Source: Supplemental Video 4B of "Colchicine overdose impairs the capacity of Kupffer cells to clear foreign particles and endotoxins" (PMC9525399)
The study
The authors use two-photon intravital imaging of intact livers in anaesthetised mice to ask how colchicine, which prevents microtubule formation, affects Kupffer cells, the resident macrophages of the liver.

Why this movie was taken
It shows a colchicine-treated mouse and is paired with a control-mouse movie. Kupffer cells are marked by an intravenous red-fluorescent F4/80 antibody. Green-fluorescent bacterial lipopolysaccharide (LPS-Alexa Fluor 488) is given through a tail vein catheter during recording. About 15 min before the end, a green-fluorescent bile acid analogue (CLF) is injected to mark bile canaliculi, so late green signal may come from either dye. The paper does not say what the blue channel or the bright white-cyan spots are. The colchicine dose and the interval before imaging are not stated for this movie (6 h in the companion movies). Single panel; printed clock 0.0 to 141.1 min; scale bar 50 µm.

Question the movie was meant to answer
Where does the green signal go over time after LPS injection in a colchicine-treated liver, and how does it change in the red-marked Kupffer cells?

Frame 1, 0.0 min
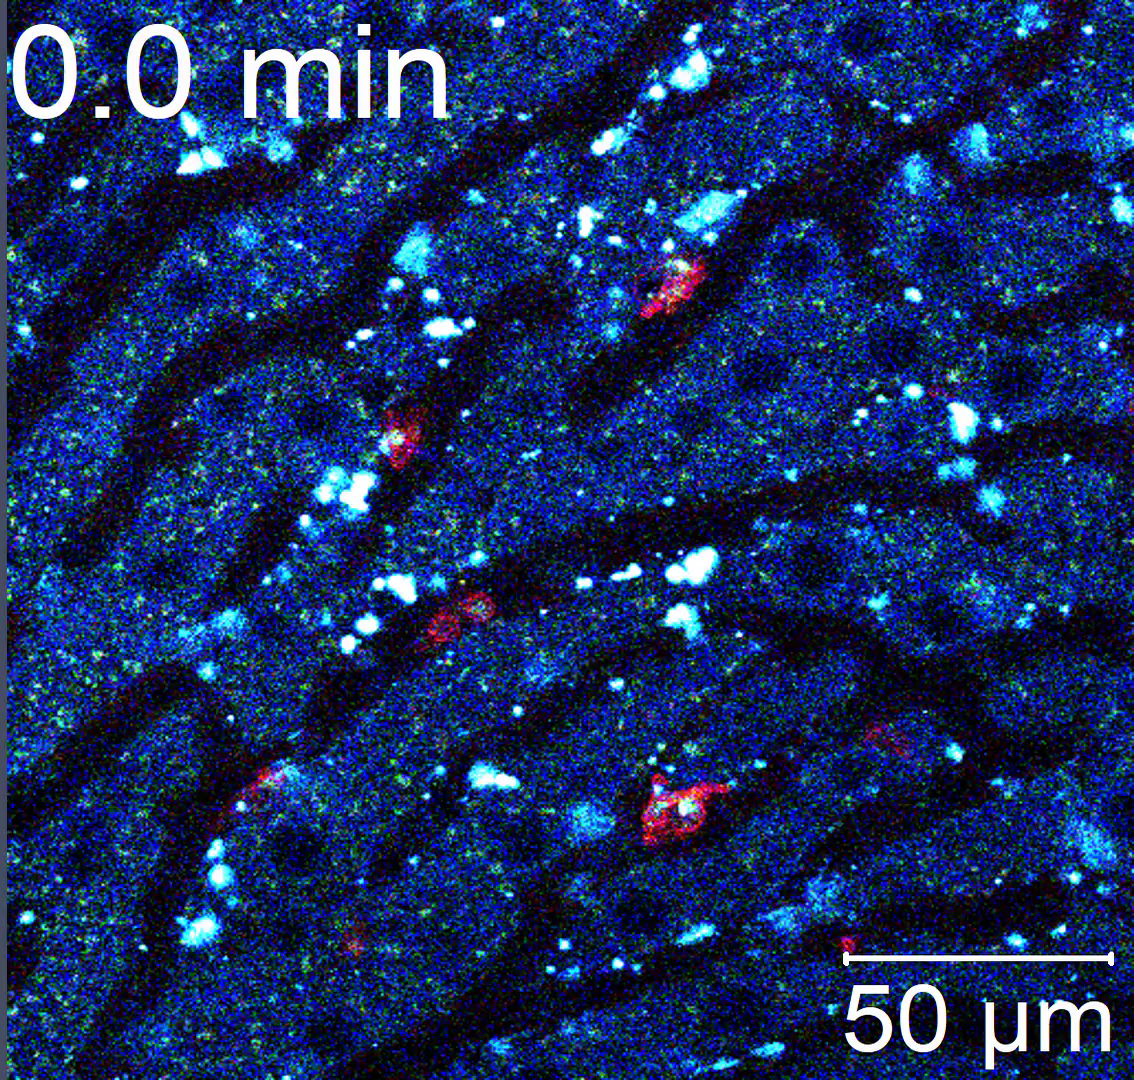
The liver tissue here is arranged as plates of hepatocytes separated by sinusoids, the capillaries that carry blood past them. The hepatocyte cytoplasm glows faintly around dark, round nuclei, probably from NAD(P)H autofluorescence, and the sinusoids are dark channels between the plates. F4/80 antibody marks a handful of Kupffer cells along or within these channels, where they can sample the blood. One extends short processes, while others look compact; a single frame cannot tell whether colchicine shaped them.

In normal liver, Kupffer cells and sinusoidal endothelium clear LPS from blood through surface receptors and endocytosis, and hepatocytes can also take it up and pass some into bile. Colchicine blocks microtubule assembly, so it could disturb vesicle transport, macrophage shape or cytokine release. The experiment asks where LPS goes under that condition.

The tissue appears to be at baseline: the sinusoids carry no obvious LPS signal, and hepatocytes show only scattered weak speckle. Bright deposits line many plates and sit near sinusoids; they may be stellate-cell vitamin A droplets or lipofuscin-like granules. Several Kupffer cells already contain bright inclusions, possibly autofluorescent lysosomal material, so later LPS uptake must be judged as a gain over this starting signal.

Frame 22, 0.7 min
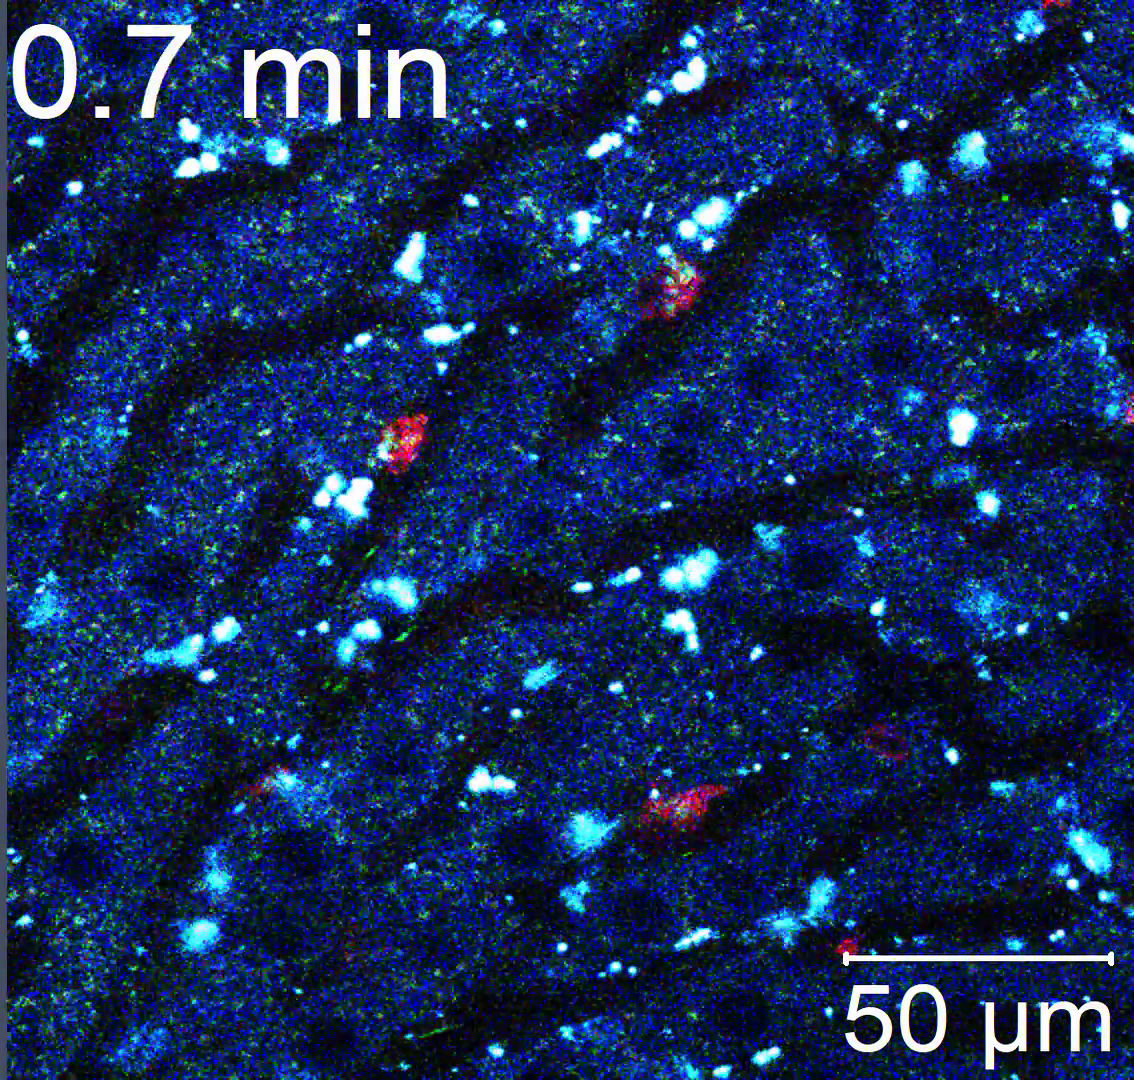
The first labelled LPS is probably just entering this part of the liver in the blood. At 0.7 min, short, thin streaks of green-dye signal appear inside a few sinusoids, lying roughly along the vessels, where the lumen was dark until then. Material fixed to the vessel wall would look like spots or a lining, so streaks suggest something moving during the scan, probably dye-bearing plasma squeezed between red cells, or small LPS aggregates. They are sparse and appear only at the end of the interval, so a filling of the sinusoids should follow if this is the injected bolus.

No cell shows clear uptake yet: Kupffer cells keep only the inclusions they already had, and hepatocyte speckle has not risen. A pair of Kupffer cells fades, another loses its visible processes and a third looks larger, but neighbouring deposits and nuclei change too, so the focal plane has probably shifted rather than the macrophages having remodelled.

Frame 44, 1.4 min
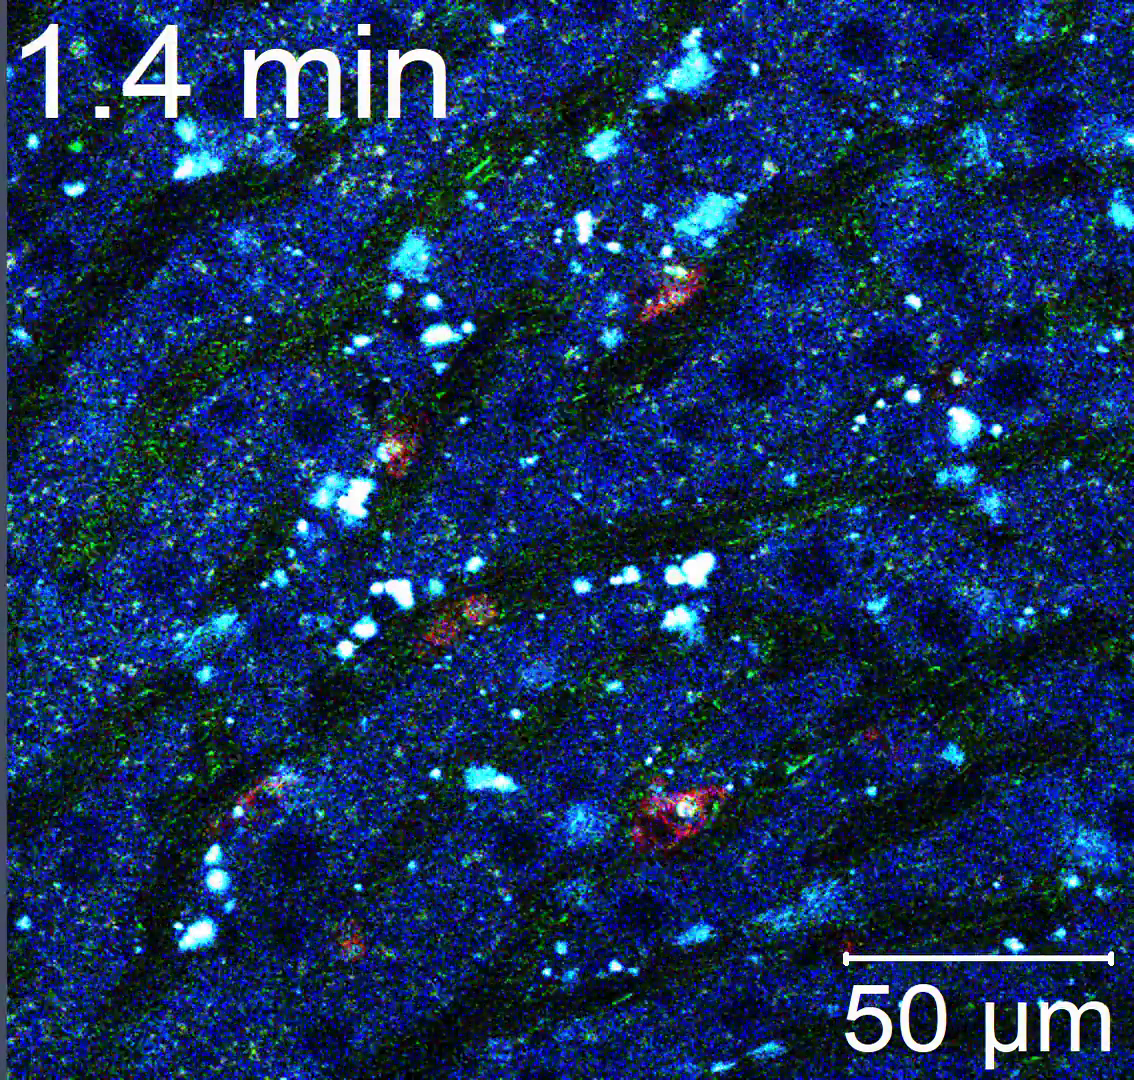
Blood-borne LPS is now reaching most of the sinusoid network, which bears out the earlier reading that the first streaks were the leading edge of the injected dose. Through 1.1 and 1.2 min a faint grain of LPS signal spreads into several sinusoids, and by 1.4 min most of them carry fine streaks along their length. This pattern fits flowing plasma broken up by red cells, which exclude the dye. The signal is still weak and patchy, probably because the dose is still arriving and mixing into the circulation.

The signal follows the lumen, with no convincing build-up along the vessel wall or in hepatocytes, so delivery seems to be ahead of uptake. A Kupffer cell pair comes into view inside a sinusoid and others show brighter inclusions, but this happens abruptly between 1.2 and 1.3 min, together with changes in nuclei and deposits. The focal plane therefore shifted, and these inclusions cannot yet be counted as captured LPS. The plasma rise began before that shift, so it is probably real.

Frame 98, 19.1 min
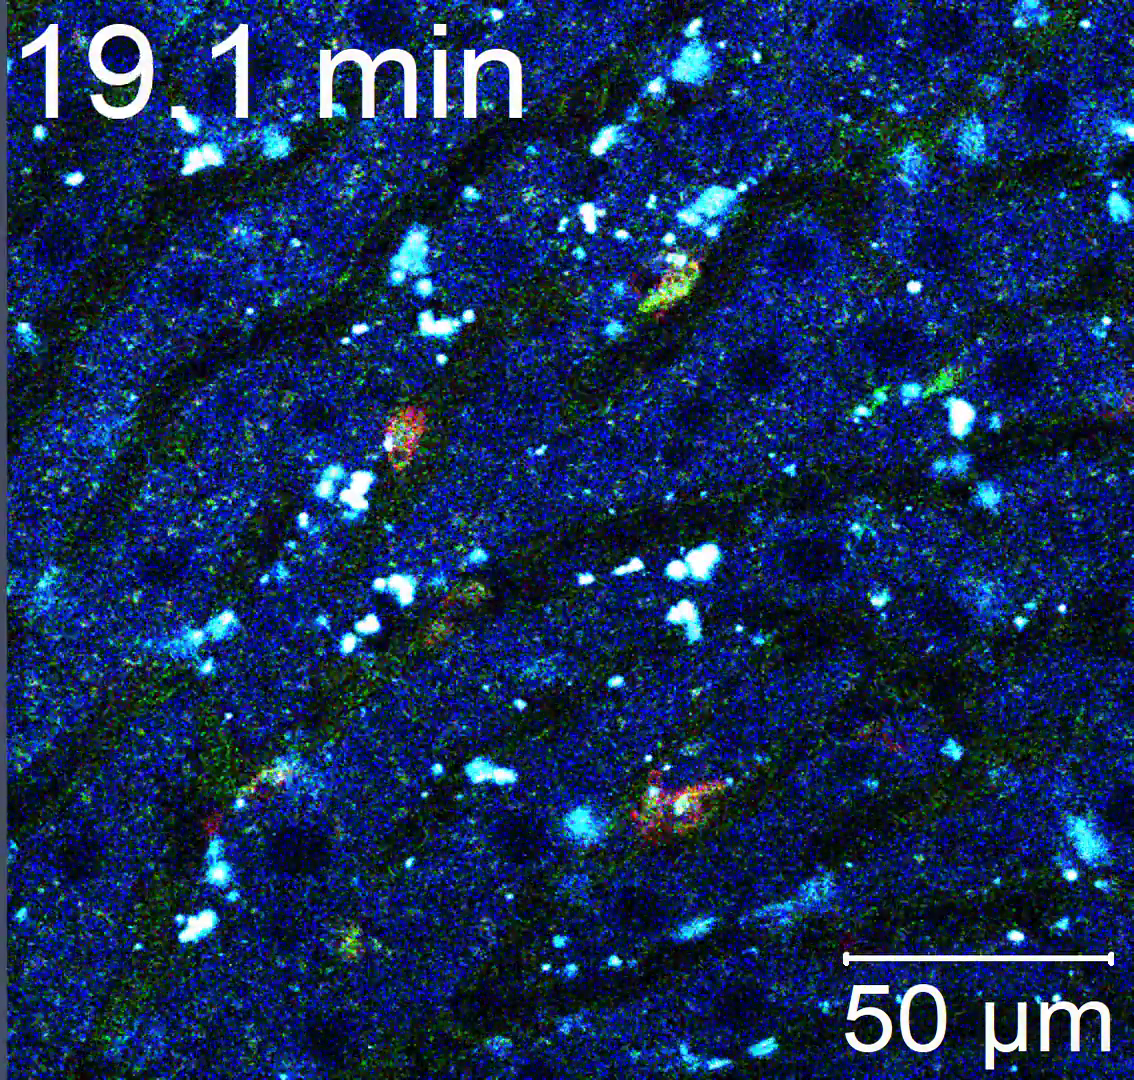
Kupffer cells are now capturing LPS from the blood, so colchicine has not abolished this early step. The clearest case is the cell beside the upper sinusoid: LPS signal is rising in it by 4.1 min, fills much of its body by 10 min and overlaps strongly with F4/80 by 16 to 19 min. This exceeds its original inclusions and builds up steadily in one place, so a focus shift alone cannot explain it. Surface binding followed by endocytosis is likely, and internalisation can begin with actin before microtubules are needed.

Uptake is uneven. The large Kupffer cell in the lower plate gains only modestly, while a slender structure among deposits, with barely any F4/80 at 1.4 min, becomes strongly LPS-positive. It could be a poorly labelled Kupffer cell or endothelium. The rounded pair's LPS-rimmed outline comes and goes with focus.

The blood is only partly cleared. Lumen signal peaks at 1.4 to 4.8 min and then falls, but at 19 min about two-thirds of the rise above baseline is still there, as a faint grain. Clearance and distribution elsewhere could both contribute to the fall, and the cells are still meeting LPS. Hepatocytes show no clear gain.

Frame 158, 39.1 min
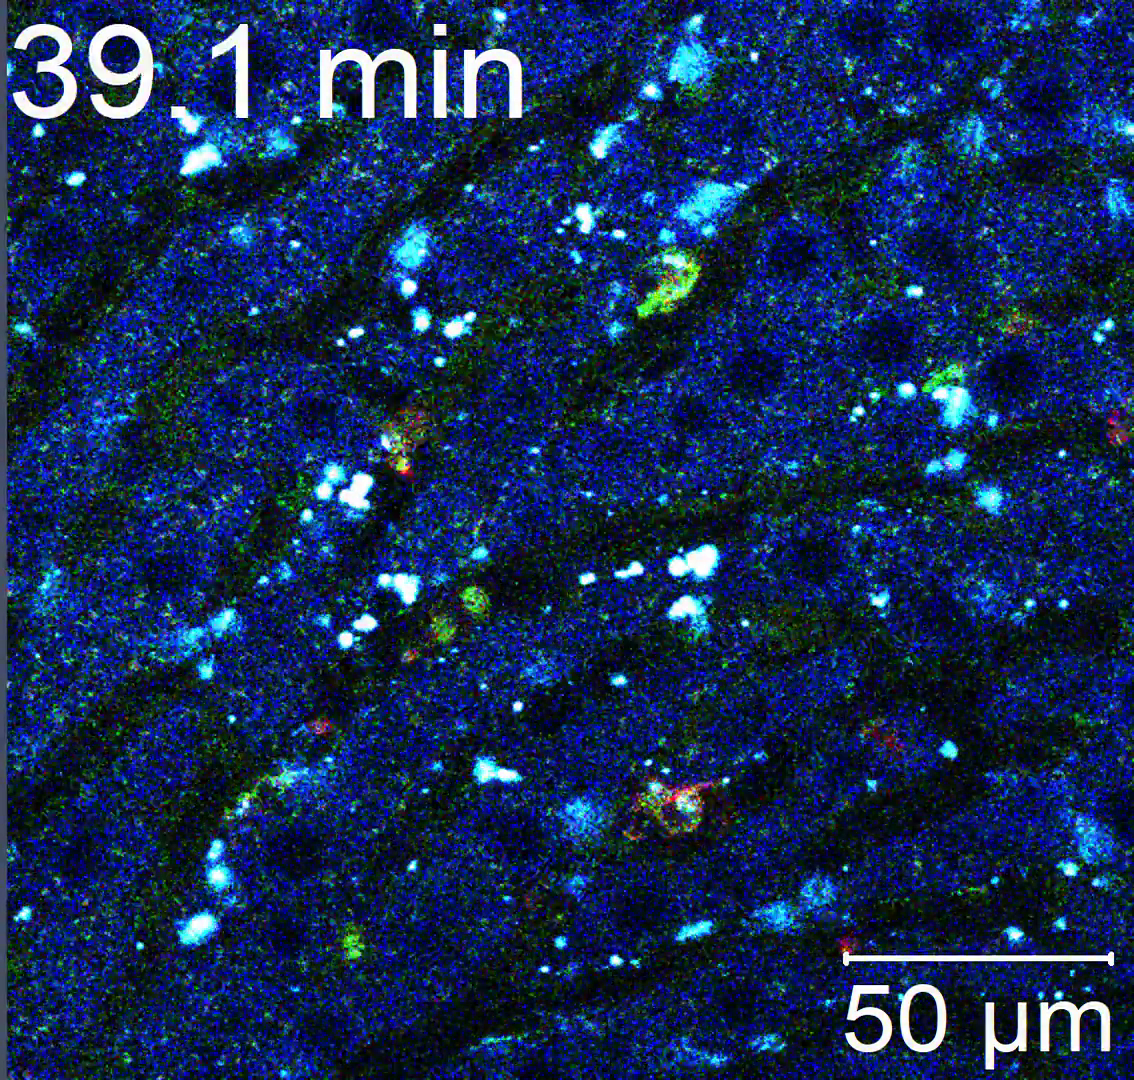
The Kupffer cells continue to concentrate LPS from blood that still carries it: the lumen signal barely changes from 19 to 39 min and keeps about two-thirds of its peak rise, so supply has not run out. The cell beside the upper sinusoid gains another sixth or so and by 39 min holds LPS in a curved band around a weakly labelled centre. This could be endosomes packed around the nucleus or a vacuole; bleaching of the F4/80 dye adds to the shift toward LPS. The rounded pair shows LPS as rims at 22 min and as fuller bodies by 39 min, with large swings as focus changes. Each is about 6 µm across, so they may be slices or lobes of a Kupffer cell, or attached leukocytes.

Small F4/80-positive bodies also become mobile. At the edge of the large lower cell an F4/80-rimmed ring about 6.5 µm wide stands apart by 30.8 min and moves some 16 µm away through 35.5 min, while the main body stays put. Another leaves the curved cell at the left between 21 and 23 min. They carry little LPS. They could be shed pieces of Kupffer cell or crawling F4/80-positive monocytes; the frames do not show which.

No LPS lines canaliculi or clearly rises in hepatocytes.

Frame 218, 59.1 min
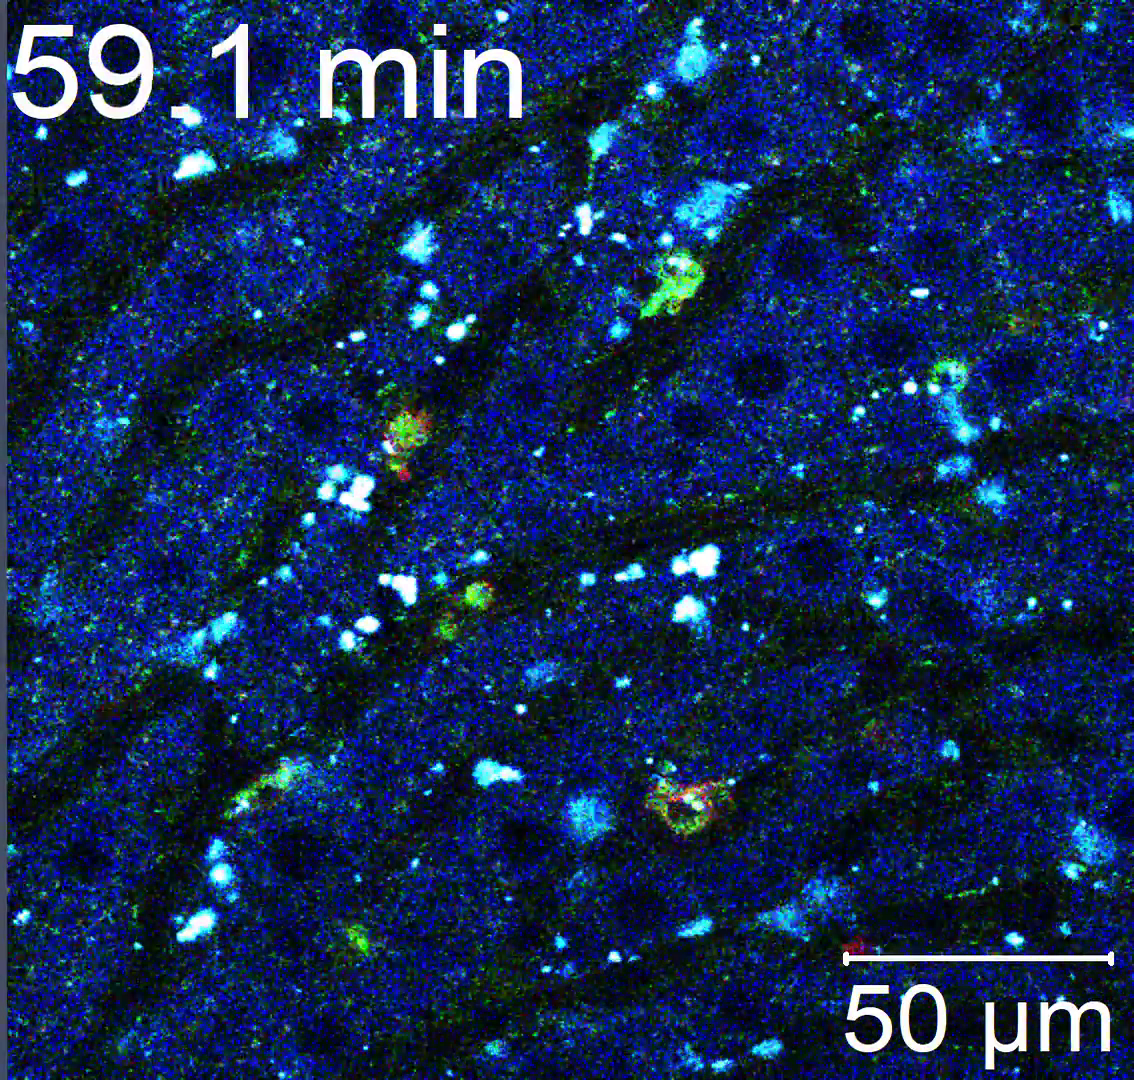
The Kupffer cells keep adding LPS slowly, and the early cell is still among them. The cell beside the upper sinusoid gains about another sixth between 39 and 59 min, close to its pace over the previous 20 min, so uptake there still exceeds loss. The large lower cell gains by a similar fraction from a much lower level and carries LPS in a ring around a dark centre that may be its nucleus or a vacuole. Cells therefore differ mainly in how much they captured early, perhaps through receptor level or exposure to flow, and the slower one is not catching up in absolute terms.

The cell above the cluster of deposits brightens and dims with focus. Its mix moves toward LPS, but its LPS signal is no higher than at 39 min while its F4/80 has dropped by about a quarter. Deposits fade by a similar fraction in the F4/80 channel, so bleaching or focus explains this shift better than uptake does. The compact body in the lower plate does brighten with LPS.

The sinusoid lumens keep about 60% of their peak LPS rise, so LPS probably still circulates. Sparse fine streaks along a lower sinusoid could be endothelial uptake. Canaliculi remain unmarked, and hepatocytes show no clear gain.

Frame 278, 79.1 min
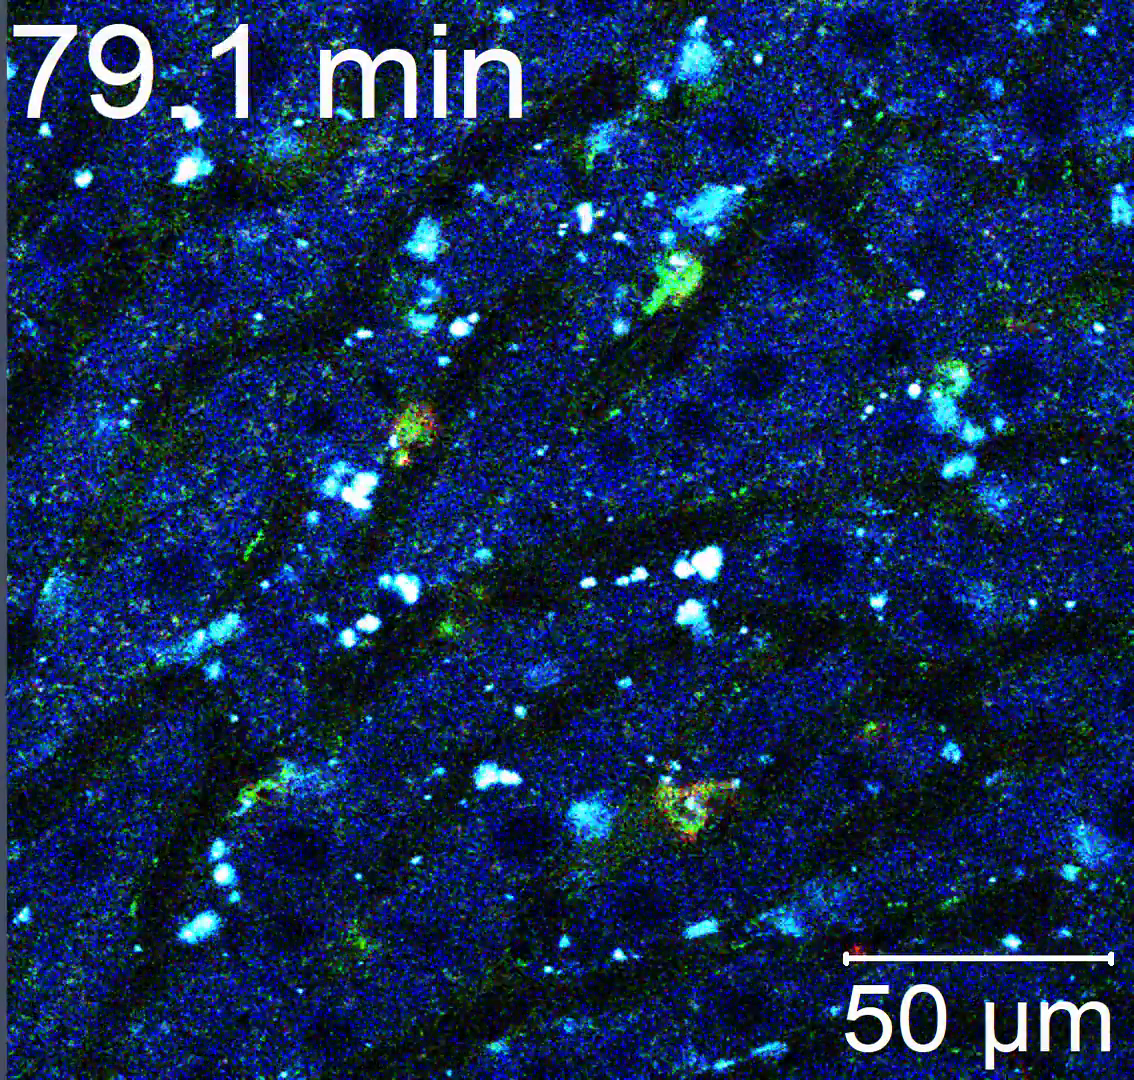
The early Kupffer cell has reached its ceiling while the slower one still gains. The cell beside the upper sinusoid stays heavily loaded but stops rising after about 60 min and dims slightly in both LPS and F4/80, as bleaching or a small focus change would give. The large lower cell gains nearly a fifth more LPS while its F4/80 hardly changes, so here fading antibody cannot account for the shift. The sinusoid lumens hold a nearly steady LPS level, which would allow continued uptake. The cell above the deposits dims and recovers by 72.5 min as focus drifts, so this is not release.

The rounded pair shows LPS shells around dark centres at 65.8 and 69.1 min, then fades in and out of the plane. I earlier read its fuller bodies as a gain, but that could be a slice through the cap of the same shell. Its fixed position argues against passing blood cells; the centres may be nuclei or vacuoles.

Fine LPS dots and dashes recur along sinusoid margins, some near where they lay at 59 min. This strengthens the case for endothelial uptake, or thin Kupffer cell processes, over flowing plasma. Hepatocytes show no clear gain, and canaliculi remain unmarked.

